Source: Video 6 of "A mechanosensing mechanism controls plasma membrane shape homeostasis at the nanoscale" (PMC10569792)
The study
The authors stretch cultured fibroblasts on an elastic PDMS membrane, release the stretch (which compresses the cells), and study how the plasma membrane responds and what the curvature-sensing protein IRSp53 does in it.

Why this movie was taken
It is one of a series testing IRSp53 mutants. The cell is a mouse embryonic fibroblast lacking endogenous IRSp53, with untagged IRSp53 put back, overexpressing EGFP-IRSp53-I268N (CRIB domain loss of function, impaired Cdc42 interaction). Top row: mCherry membrane marker (magenta in merge). Middle: the GFP-tagged mutant (green). Bottom: merge. Left: whole cell; right: the red box magnified. Live fluorescence, one image every 3 s: relaxed, then 3 min at about 5% equibiaxial stretch, then 3 min after release. Printed clock 00:00 to 09:00 min. No scale bar.

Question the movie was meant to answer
How do the membrane and mutant IRSp53 signals behave before, during and after stretch?

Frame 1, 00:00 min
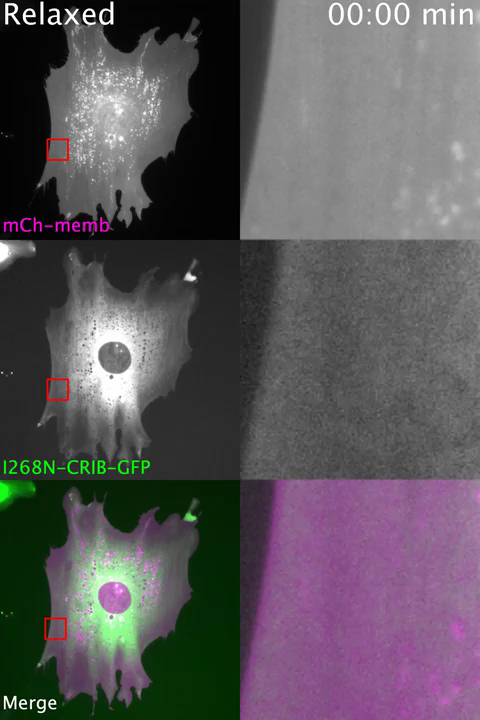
The fibroblast is resting and well spread, with concave edges strung between pointed, probably adhesive, corners. In the magnified margin the membrane marker is nearly even, so the plasma membrane shows no resolvable buds or folds. The marker's bright spots crowd around the nucleus, with a few reaching the inner part of the magnified region; they are probably endosomes and other internal membranes, and must not be mistaken for stretch-induced structures.

IRSp53 normally links membrane shape to actin: its I-BAR domain binds curved membrane, its CRIB domain receives Cdc42, and its SH3 domain recruits actin regulators. In other work, Cdc42 binding relieves IRSp53 autoinhibition. I268N impairs that input while leaving the I-BAR domain in place. Here the mutant looks largely cytosolic: it is brightest where the cell is thick around the nucleus, largely excluded from the nucleus and from vesicle-like holes, and dim and diffuse at the thin margin, with no clear edge enrichment or puncta.

Stretch should draw on membrane reserves, and release should leave excess membrane, which in such cells can be stored as small outward buds that actin then flattens. The test is whether this mutant gathers on them. The untagged wild-type IRSp53 also present could still support recovery.

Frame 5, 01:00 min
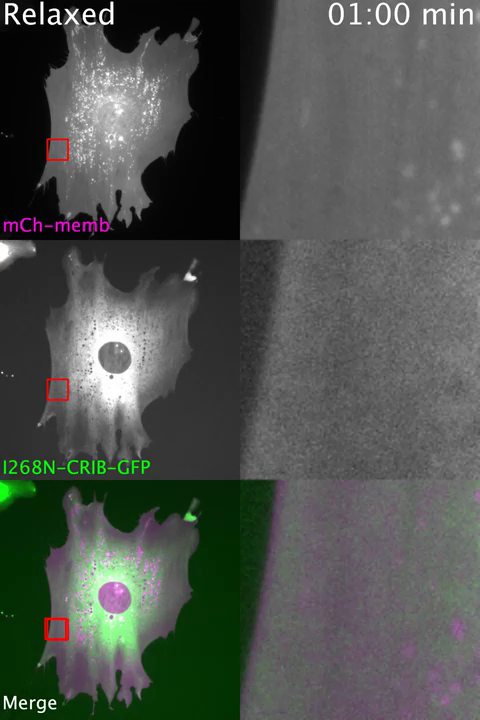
The resting fibroblast holds its shape: its margin and pointed corners stay in place, and its plasma membrane still forms no resolvable buds. This gives a relaxed baseline against which structures appearing after release can be judged.

Inside the cell, some compartments carrying the membrane marker shift. In the inner part of the magnified region the brightest spots stay put, while a fainter one now stands out closer to the margin. This fits ordinary endosome traffic, though a vesicle moving into focus would look the same.

I268N remains diffuse, without puncta or edge enrichment, as expected if most of it is cytosolic and the flat membrane offers few curved sites. It could also be held inactive by weak Cdc42 input, and the baseline cannot separate the two. The GFP signal brightens by the same amount inside the cell and in the cell-free area beside it, and the magnified membrane signal likewise drops equally in both while the whole-cell membrane signal holds. Both changes are therefore background or display offsets, not recruitment or membrane loss.

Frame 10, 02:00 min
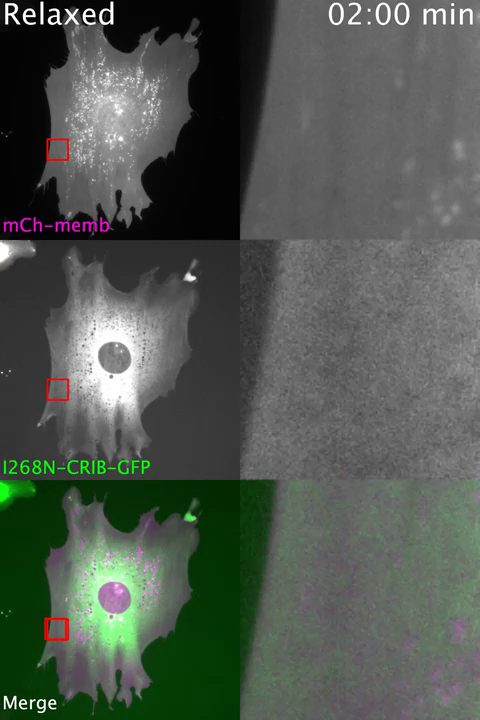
The resting fibroblast is still in mechanical steady state: its margin and adhesive-looking corners hold their positions, and its plasma membrane remains free of resolvable buds or folds. Two minutes without such structures makes spontaneous budding at this margin unlikely to be common, although buds below the resolution limit could be missed.

The internal compartments carrying the membrane marker change only slightly. The cluster in the inner part of the magnified region keeps its arrangement, while a faint, elongated compartment nearer the margin becomes narrower and dimmer. It could be a tubular endosome moving or leaving focus, but the change is too weak to show directed traffic. The membrane marker itself fades by only about 3% in this minute, a slow drift that fits bleaching.

I268N still spreads diffusely through the thin cytoplasm, with no puncta or edge enrichment. Its signal again rises broadly, and by as much in the cell-free surroundings as in the cell, so this is background rather than recruitment. The mutant's response to membrane curvature therefore remains untested.

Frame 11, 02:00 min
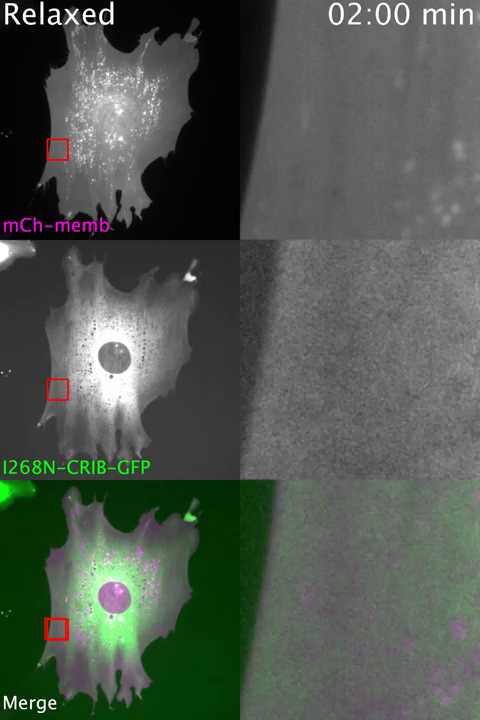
The resting fibroblast shows no visible change here, and none would be expected: the clock still reads 02:00 min, so this is effectively the same moment as the last note. The margin, its adhesive-looking corners and the marker-bearing internal compartments keep their positions. The plasma membrane has no resolvable buds, and I268N remains diffuse in the thin cytoplasm.

Because no time has passed on the clock, this match adds no evidence that the cell is stable. The baseline still rests on the comparison from 00:00 to 02:00 min. The cell has not yet been stretched, so neither its membrane reserve nor the mutant's response to curvature has been tested.

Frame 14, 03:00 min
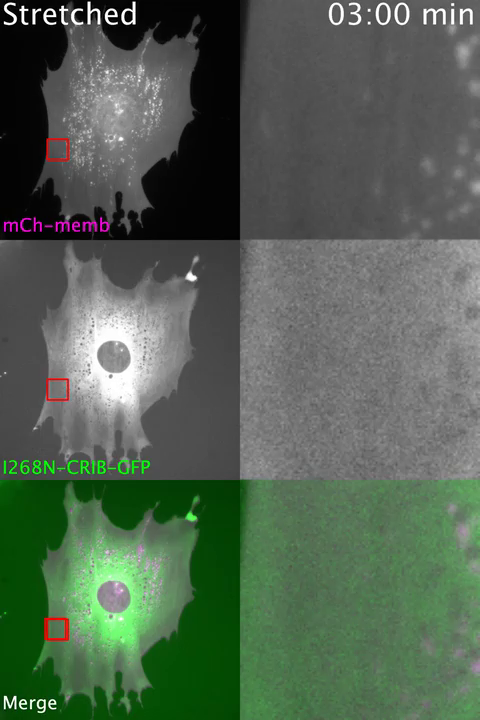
The fibroblast is now being stretched through its attachments to the membrane substrate, and it deforms with it. Its main corners move outward without detaching, and its margin shifts almost out of the magnified region. The marker-bearing compartments move outward as a group, keeping their arrangement while the spacing between them widens by about 4 to 5%, close to the imposed strain. This points to passive strain carried through the adhesions and cytoskeleton, not endosome traffic or protrusion. Weakly held edge does not simply follow: at the end of the cell with several narrow feet, gaps open and one thin tongue between them narrows.

About 5% in both directions adds about 10% area, more than a bilayer can usually stretch, so the intact cell probably draws on membrane reserves. In fibroblasts stretched in the same way, flattening ruffles supply the area (PMC4490354). The membrane marker drops by about 9% over the whole cell and 16% at the thin margin, several times the slow drift at rest. That fits the same marker spread over more area, with thinning or focus perhaps adding to it at the margin.

I268N stays diffuse, with no puncta or edge enrichment; the dark holes in it are vesicles carried into view. Stretch flattens membrane, so it offers few curved sites, and the real test is release.

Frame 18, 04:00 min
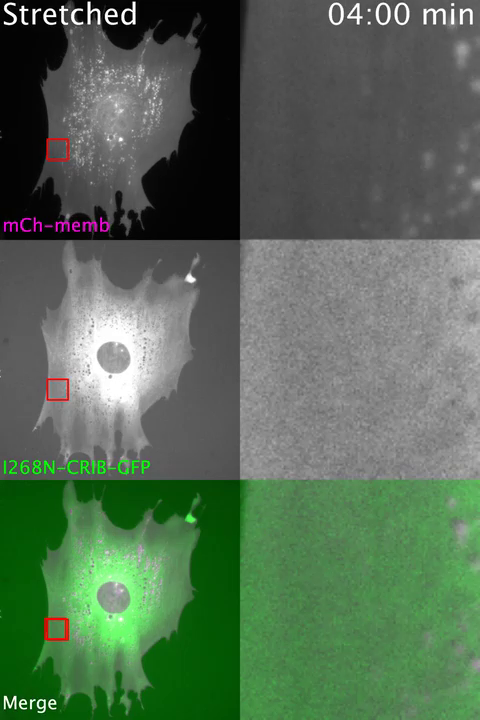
The fibroblast now holds the stretch without yielding. Its corners stay anchored, and its long concave margins neither retract nor creep outward, so the shape change came with the stretch and the adhesions and cytoskeleton are bearing it. Only small free lobes at the two ends, which had drawn in on stretching, begin to spread again, probably by slow protrusion. The plasma membrane still forms no resolvable buds or folds. Tension may have eased as reserves unfolded or membrane was added, but shape alone cannot show this.

The marker-bearing compartments keep their overall arrangement at the stretched spacing. A few shift slightly and not all in the same direction, and a faint one near the margin fades, which fits small endosome movements or changes in focus. The membrane marker dims only a few per cent at constant strain, about as fast as it did at rest. That slow part fits bleaching, and it leaves the sharp drop on stretching as a separate event tied to the added area.

I268N remains diffuse, with no puncta or edge enrichment. A minute of sustained stretch therefore does not visibly recruit it, as expected if flattened membrane offers its I-BAR domain few binding sites.

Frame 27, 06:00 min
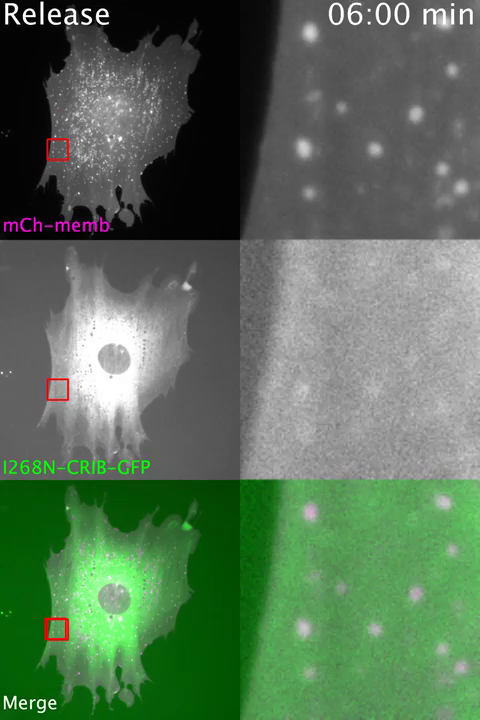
Release compresses the fibroblast, and its plasma membrane now stores the surplus area in buds. The cell recoils fully to its resting size, bringing its margin back into the magnified region while its corners stay attached. Bright, rounded membrane spots dot the thin margin, which was smooth through rest and was still smooth at 05:00, and similar spots cover the thin parts of the whole cell. The flat membrane between them brightens again by about 15%, reversing the drop on stretching. Such broad appearance fits mechanical buckling of excess membrane better than endosome traffic, which had been slow and mostly central.

I268N stays mostly diffuse at the margin, but it forms a clear soft spot at one of the two largest buds and a weaker one at the bud deeper in the sheet. The earlier vesicles appeared as dark holes in this signal, so the absence of holes here supports cytosol-filled outward buds. That cytosol could account for the spots without I-BAR binding. Whether they persist as the buds resolve is the next test.

The free edge changes too. At the end with narrow feet the thin tongue has rounded into a broad lobe. At a distant corner I268N now outlines loops and small spots just inside the edge, with little matching membrane signal. They could be thick, actin-rich folds or real local enrichment.

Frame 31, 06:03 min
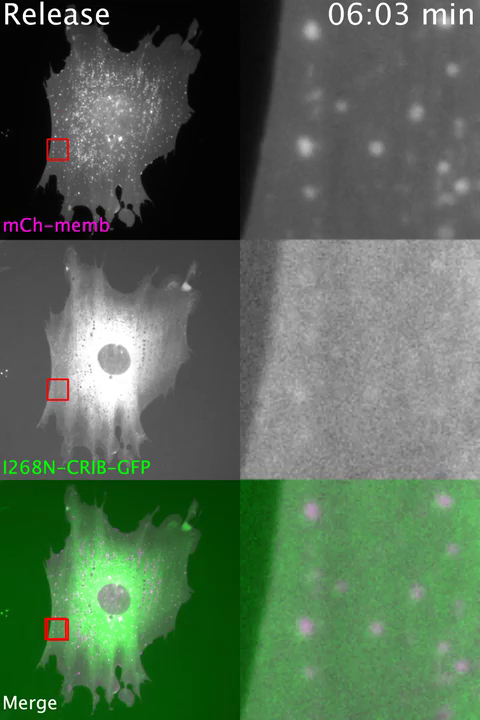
The plasma membrane begins to take back its compression buds within three seconds. Nearly every bud keeps its place, as expected of deformations fixed in the membrane rather than vesicles carried by motors, but most buds in the magnified margin lose about a fifth to a third of their membrane signal, the largest included. The flat membrane, the sharpness of the cell edge and an older internal compartment do not fade with them, so a focus change explains this poorly. Loss this fast could be passive spreading back into the sheet, active flattening, or both. In similar cells, resorption as a whole takes about two minutes and slows when actin or ATP is depleted (PMC4490354).

I268N does not build up on the buds. Its spot at the large bud near the edge weakens while remaining visible, and the corner loops seen at release stay in place. Three seconds is too short to judge whether recruitment fails or is only delayed.

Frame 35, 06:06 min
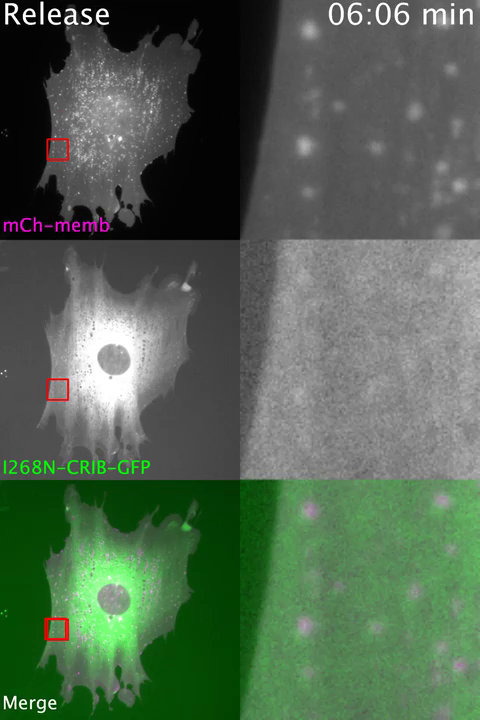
The plasma membrane continues to take back its compression buds, and they do not all go at the same rate. Over these three seconds a bud in the middle of the magnified margin loses over 40% of its membrane signal and several others about a quarter, while the large bud near the cell edge gives up only about 15%. The cell edge stays almost as sharp and an internal compartment holds its signal, so this is real bud loss rather than defocus.

The fading buds stay in place, as expected if their membrane flows back into the surrounding sheet rather than leaving as motor-driven vesicles. Such early loss could be passive; nothing here shows whether actin is involved.

I268N still shows only soft brightening at a few buds, without growing puncta. The fading middle bud looks less dominated by membrane marker in the merge, but mainly because that marker falls, so this is not evidence of mutant recruitment.

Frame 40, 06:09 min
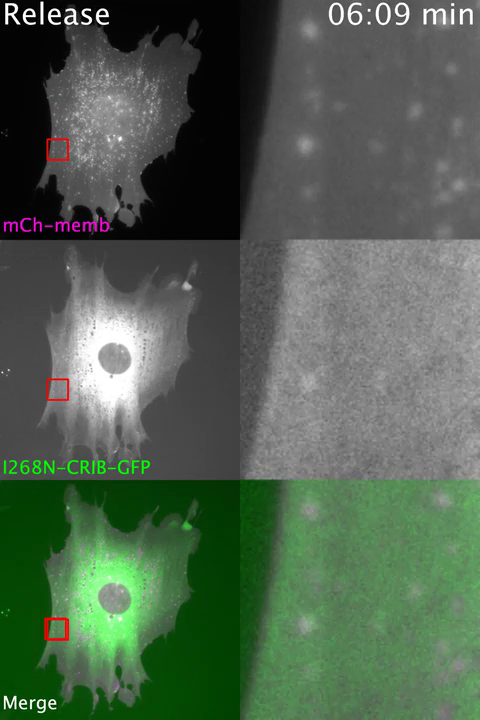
The plasma membrane keeps reabsorbing its compression buds, still at unequal rates. The middle bud, already weakening in the last step, falls by more than half, and a small neighbour of the large edge bud also dims but remains. The large edge bud loses about a third and persists. The cell edge and an internal compartment soften too, by about a fifth to a quarter, so defocus now contributes to every loss. Continued fading at fixed sites still favours flattening into the sheet over transport. Size alone does not set the pace: the middle bud began about two-thirds as bright as the large one yet is going much faster, while one much fainter bud nearer the edge hardly changes. Actin's part remains unseen.

I268N shows its clearest spot yet at the large bud, as bright as at release although the bud's membrane signal has more than halved. Cytosol in the bud could account for it, but so could weak I-BAR binding. The whole mutant image has shifted slightly relative to the membrane image, leaving a mutant-poor rim at the margin that is not withdrawal from the edge.

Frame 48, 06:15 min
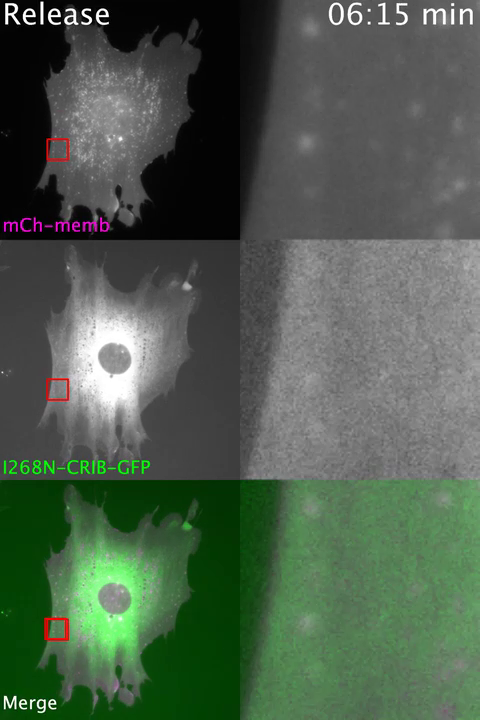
The plasma membrane probably keeps taking back its compression buds, but a loss of focus now hides how fast. Over these six seconds the nearly spent middle bud sinks almost to the level of the surrounding sheet, and the large bud near the cell edge loses about 40% of its membrane signal. The inner, probably endosomal compartments and the cell edge soften as well, so part of every loss is defocus. None of the buds moves away before fading, which again fits membrane flowing back into the sheet rather than vesicle transport.

I268N's spot at the large bud weakens together with the membrane marker, as both should when focus is lost. It has still lost less since release than the membrane has, so this step neither shows cytosol draining from the bud nor rules out some mutant staying on it. Actin, not labelled here, could be driving the flattening, perhaps helped by the untagged wild-type IRSp53.

At the end of the cell with narrow feet, the free edge grows brighter in membrane marker beside a notch and the rounded lobe has spread. This is probably the start of ruffling, a second place where surplus membrane could go.

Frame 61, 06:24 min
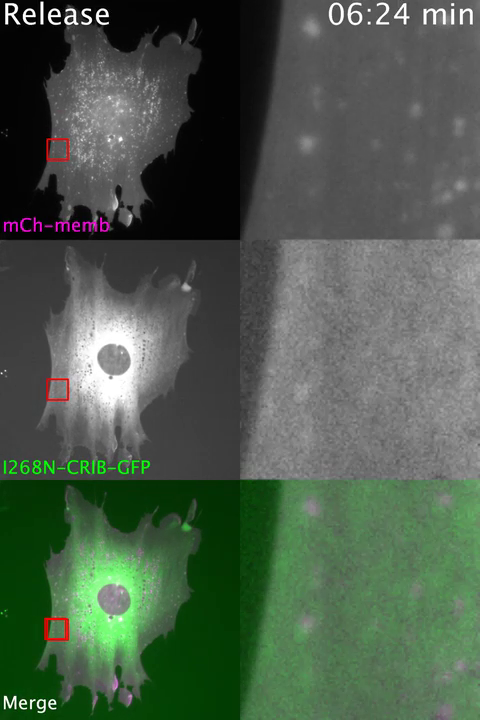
The fibroblast now starts to fold up its free edge at both ends, while the remaining buds at the magnified margin change little. From about 06:18 the rounded lobe between the narrow feet, the notch beside it, and the lobe and projection at the distant corner each gain a sharp, membrane-rich rim within seconds. This looks like lamellar edge lifting into ruffles, probably through actin, which is not labelled here. It comes just after the fastest bud loss and could be another way to use surplus membrane.

In the magnified margin the large bud near the cell edge and its brighter neighbours persist at the same sites, while a faint bud just along the margin sinks further. Other weak spots and the inner, probably endosomal cluster become crisper together, so focus is recovering rather than new buds forming.

I268N's spot at the large bud is nearly as strong as at release, although the bud now carries only about a third of its original membrane signal. The mutant has therefore not left in step with the membrane. Cytosol remaining in a still swollen bud could explain this, and so could weak I-BAR binding. The mutant-poor rim has gone as the two images realign, and the mutant follows the new ruffle rims faintly.

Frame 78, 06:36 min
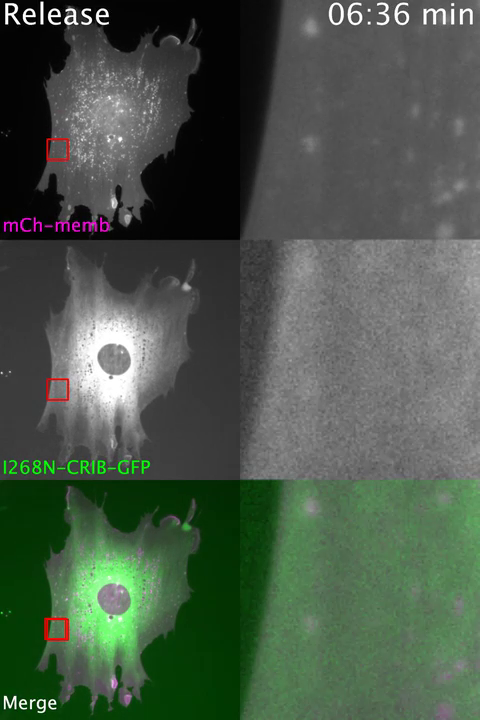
The plasma membrane resumes taking back its compression buds, and ruffles at the cell's ends close up. In the magnified margin the large bud near the cell edge loses about two-thirds of its membrane signal in these twelve seconds, mostly in a single three-second step after 06:30. The equally large bud further along the same margin and the inner cluster hold up, and the cell edge stays sharp, so defocus cannot explain it. Such sudden, selective loss at a fixed site suggests local collapse of a bud into the sheet. The two largest buds began alike and now differ severalfold, so size alone does not set their lifetime.

I268N's spot at the collapsing bud at last fades too, to about half. Mutant that had stayed while the bud was still swollen leaves as it flattens, which fits draining cytosol but also loss of weak binding with curvature.

At the end with narrow feet, both bright rims fold inward into compact, membrane-rich bodies. At the distant corner the lobe's rim becomes a bright arc, the projection beside it is edged in marker, and a second stretch of edge begins to brighten. These are probably ruffles, and I268N also brightens along the arc.

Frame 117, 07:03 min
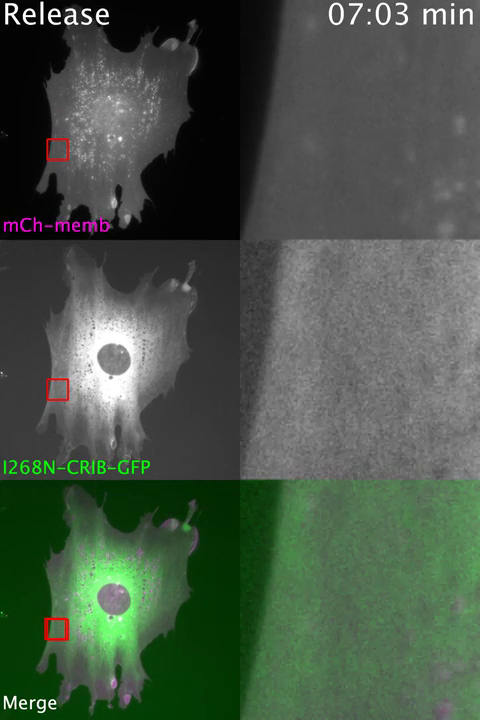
The plasma membrane has now taken back almost all its resolvable compression buds, about a minute after release, and the cell's surplus is most visible in its ruffles. Over these 27 seconds the remaining large bud further along the magnified margin fades at its original site, the earlier-collapsed one keeps only a trace, and smaller buds vanish. Across the thin parts of the whole cell, spots return to their number before release. Focus softens in the last few seconds, but the inner cluster survives much better than the buds, so defocus or bleaching alone cannot explain the loss. Its persistence also fits endosomes, some of which were already there at rest.

At the magnified margin I268N forms no puncta on the shrinking buds, and its spot at the large one dissolves into even cytoplasmic signal. Flattening is thus completed without lasting mutant accumulation; the untagged wild-type IRSp53 may support it, probably through actin.

At the distant corner, the lobe's arc folds into a cup-like patch and the second stretch of edge sharpens into a long, curved rim. I268N is not absent there: it brightens in the cup and in spots along the rim, though less strongly than the membrane marker. Folded, thicker cytoplasm could do this without specific binding.

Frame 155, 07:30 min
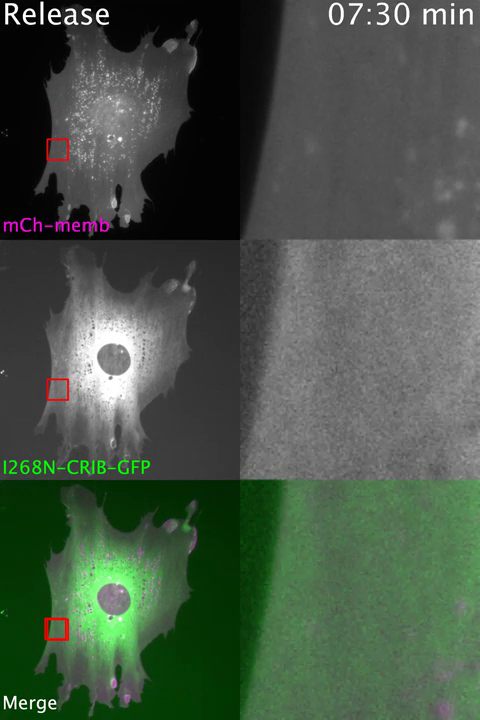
The plasma membrane has largely finished taking back its surplus area, and the fibroblast settles toward a smooth margin about 90 seconds after release. The trace near the upper part of the magnified margin fades out, while the one at the large edge bud's former site persists just above the sheet. Resorption therefore slows sharply after its rapid first minute, and this remnant could be unflattened membrane or a small vesicle. No buds form anew, as expected without further compression.

The inner cluster holds its arrangement. Patches poor in I268N lie at its lowest and uppermost compartments, as expected for vesicles that exclude cytosol, which favours endosomes over surviving buds there.

At the magnified margin I268N stays diffuse, with no late puncta, so its failure to gather there was not merely a delay. It still cannot show whether the mutant is inactive, because untagged wild-type IRSp53 may support the recovery.

At the distant corner the ruffles are still working: the folded lobe draws into a compact, crumpled patch, and the curved rim beside it stays bright and thickens toward one end. I268N becomes clearer as discrete spots along that rim and lines the edge of a ruffle body between the narrow feet, leaving its core dark. This fits cytoplasm or weakly bound mutant in the ruffle wall around enclosed space.

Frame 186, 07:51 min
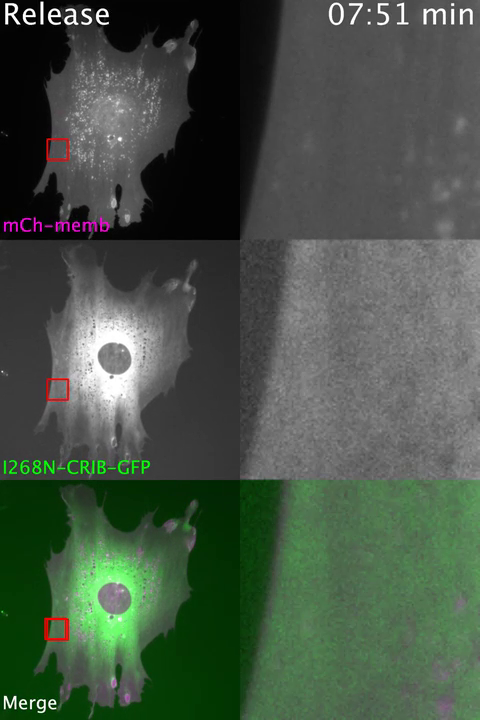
The fibroblast's plasma membrane has reached a near-steady state at the thin margin, with fast bud resorption over and little visible surplus left there. The faint trace at the large edge bud's former site and a weaker one closer to the edge stay in place, and their small brightness changes show no trend over these 21 seconds. They could be slowly flattening membrane, small vesicles, or marker retained at the bud sites.

The inner cluster is less static: its lower spots shift relative to one another and fainter ones appear beside them, while the margin holds still. Such independent rearrangement supports endosomes there rather than fixed buds, although focus may contribute.

I268N remains diffuse at the magnified margin. The mutant-poor rim returns, but again fits a slight offset between the two images, not withdrawal from the membrane.

At the distant corner the edge is far from static. The curved rim folds inward as a membrane-rich wedge, thin sheet spreads into the gap between the crumpled lobe and the neighbouring projection, and fine spikes stand out from the next corner along. The cell is therefore both folding and extending membrane there, probably through actin, and I268N spots stay on the folded rim.

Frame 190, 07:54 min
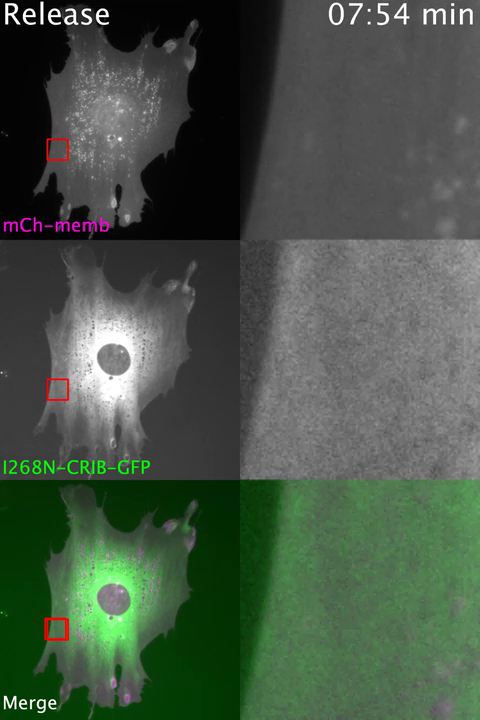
The fibroblast's plasma membrane stays near its recovered steady state, with no new buds over these three seconds. The weak traces at the large edge bud's former site and closer to the edge dim slightly, but the inner, probably endosomal cluster softens too. This is within the earlier flicker and does not show that the last surplus membrane has flattened. The cluster otherwise keeps its arrangement, so its recent rearrangement does not visibly continue here.

I268N remains diffuse and without puncta at the magnified margin. Its mutant-poor rim disappears in a single step as the whole mutant image, including the nucleus and a dark, vesicle-like patch near the inner cluster, shifts slightly while the membrane image holds still. That confirms the rim came from misalignment, not from mutant leaving and returning to the edge. A faint, broad brightening just inside the margin has no matching membrane structure and is no firmer than the noise, so it is not evidence of recruitment.

